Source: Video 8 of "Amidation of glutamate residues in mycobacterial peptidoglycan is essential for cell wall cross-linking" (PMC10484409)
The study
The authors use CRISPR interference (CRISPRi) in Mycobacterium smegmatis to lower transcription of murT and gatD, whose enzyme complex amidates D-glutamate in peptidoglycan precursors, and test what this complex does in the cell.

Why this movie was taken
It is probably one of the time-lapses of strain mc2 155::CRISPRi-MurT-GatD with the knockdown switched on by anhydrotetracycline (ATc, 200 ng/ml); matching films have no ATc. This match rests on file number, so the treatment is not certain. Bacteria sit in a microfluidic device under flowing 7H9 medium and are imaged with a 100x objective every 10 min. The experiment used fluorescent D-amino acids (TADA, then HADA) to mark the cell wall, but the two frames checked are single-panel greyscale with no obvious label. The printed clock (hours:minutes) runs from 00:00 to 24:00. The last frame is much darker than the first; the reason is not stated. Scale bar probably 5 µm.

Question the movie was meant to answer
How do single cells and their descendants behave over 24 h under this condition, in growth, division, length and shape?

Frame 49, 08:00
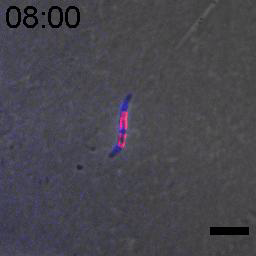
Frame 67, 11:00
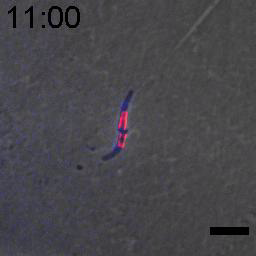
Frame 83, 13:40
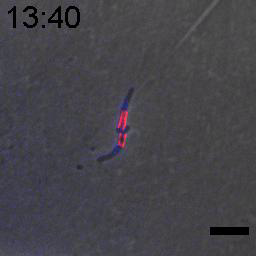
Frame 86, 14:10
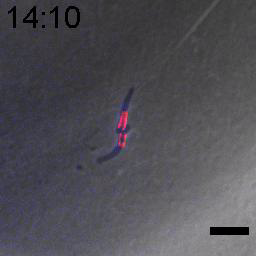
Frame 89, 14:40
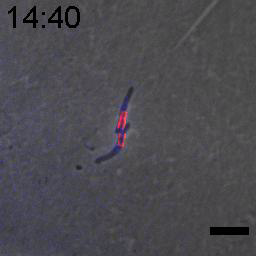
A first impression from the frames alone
The switch in faster pole may mark two sister cells already growing at different rates, several hours before outgrowth shows at the septum. Seen (note measurements): after about 07:00 the upper tip slows from about 0.5 to 0.15 µm/h, while the lower keeps about 0.3. From 14:40 to 17:40 the lower tip gains about 0.9 µm and the side rod about 1.3 µm, against 0.4 µm for the upper tip and very little for the knob on the opposite flank. A later division appears only at the lower arm. Inference: if the side rod belongs to the lower daughter, both ends of that daughter are fast and both ends of the upper daughter are slow. The difference would then belong to whole cells rather than poles, and the reversal near 07:00 could record cytoplasmic separation soon after the HADA band appeared. The probably longer upper daughter is the slower one. Unequal inheritance of remaining MurT-GatD or growth machinery is a guess. Mycobacterial sisters are known to differ in growth.

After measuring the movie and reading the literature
Sister bacteria growing at different speeds after septation
In one mycobacterial lineage with a cell-wall enzyme switched down, one daughter grew for hours about four times faster than its sister, an inequality of a kind already known, while the proposed moment and cause of the split remain untested.

The film follows one M. smegmatis founder with murT-gatD knocked down. Supplementary Figure S4 panel I is the same cell, labelled ATc+.

What is missing comes first. The proposed event, cytoplasmic separation near 07:00, and the proposed cause, unequal inheritance, cannot be tested: there is no membrane or cytoplasmic reporter and no tagged enzyme. Of three ATc+ sister pairs that can be scored, two fit a whole-cell difference (Videos 8 and 10) and one does not (Video 7). The swap of the faster outer pole is seen only in Video 8.

The seen part holds. The upper tip slows from about 0.5 um/h at 05:00-07:00 to 0.18 and then 0.10 by 13:00-17:40 (three thresholds). The lower tip stays near 0.3; a straight line fits it best to 14:10. From 14:40 to 17:40 the side rod gains about 1.2 um and the opposite knob about 0.26. Enlarged overlays join the rod to the lower TADA segment and the knob to the upper. So the lower daughter adds about 0.75 um/h, the upper about 0.19, and only the lower is seen to divide, by 20:00.

There is no switch, however. A smooth decline with a 2.4 h time constant beats one or two breaks. The 'reversal' is where a falling curve crosses a nearly steady one, so it carries no date for septum closure.

Is the difference one of cells or poles? Both ends of the upper daughter are slow, but a slow young pole is ordinary lag. The upper tip later recovers to about 0.3 um/h. The knob seemed to speed up too, but this depends on the tracking corridor and the fitted times differ, so I withdraw it as evidence. Video 10 helps: one sister stops at its outer tip and its new pole does not advance, while the other grows at both ends. Video 7 speaks against: there the slower outer pole goes with the faster new pole. I put a cell-level difference in Video 8 at about 60%.

Untreated Video 4 shows no run-down in its usable windows, so depletion may contribute, on one control.

Sister inequality is established in mycobacteria. After septum placement the two sides of M. smegmatis grow about 2.4-fold differently, the shorter side faster in 78% of cells; the shorter daughter is the faster here. The source paper plots only pooled slowing (Figs 3, S3, S4). What is left is one lineage in which the probable old-pole daughter falls behind: a new case of a known kind.

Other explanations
1. Independent poles: the old pole runs down under depletion and the two new poles take off after different lags. For: variable new-pole lag is normal (PMC6978421); Video 7's ends are uncoupled; the knob was never fast, so it did not demonstrably slow with the tip. Against: Videos 8 and 10 concordant, but two pairs could agree by chance. About 30%.
2. Generic run-down from depletion, label or light. For: in Video 9 one outer tip decays 0.35 -> 0.13 -> 0.05 -> 0, untreated Video 4 shows 0.33-0.6 without decline to frame 52. It does not explain why the sister escapes; probably a contributor to either reading above.
3. Steric hindrance of the knob. Against: the free upper tip slows too; freeing new poles does not start them (PMC6978421).
4. Wrong lineage (rod from upper cell): under 5%, a check.
5. Drift, focus, bleaching, scaling: under 5%; registered phase channel, three thresholds.
6. Uneven or escaping knockdown between sisters: cannot be tested.

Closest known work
Nearest: PMC3438161 (passages opened). Live M. smegmatis, untreated: after septum placement the two sides grow at different rates (mean fast:slow 2.39), 78% of cells faster on the shorter side. Same: post-septum inequality, shorter side faster here too, similar outer-tip ratio (about 2-3). Left as new: the faster side swaps with time, under depletion, with new poles followed - one lineage.
PMC5871693 (passages opened), review: old-pole 'accelerator' sister larger and faster. Here the probable old-pole, longer sister is the slower.
PMC6978421 (passages opened): variable new-pole lag then take-off; old pole steady. Accounts for late rod and slow knob without a whole-cell state.
PMC5596344 (search abstract only): polar dominance and cell cycle.
PMC10484409 (source, opened): pooled slowing only.

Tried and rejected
Sharp switch at 07:00: rejected by model comparison; no matching break in the lower tip.
Joint recovery of both upper ends as proof of a cell-level state: withdrawn. The knob speed-up is absent for one of three corridors (0.10-0.11 throughout at 107-119), and that daughter's TADA segment also tilts slightly, which can move the knob without growth.
Drift or threshold as cause: rejected.
Discarded data: rod after frame 107 (merges with upper cell); lower tip after about 124 (debris, base moves at division); knob after 127; bad frames near 14:30 (brightness flare); Video 4 after frame 52 (division, overlap); knob in a check (corridor too narrow); first Video 10 new-pole tracker (constant output, replaced). Checks crashed, 18 after partial output.

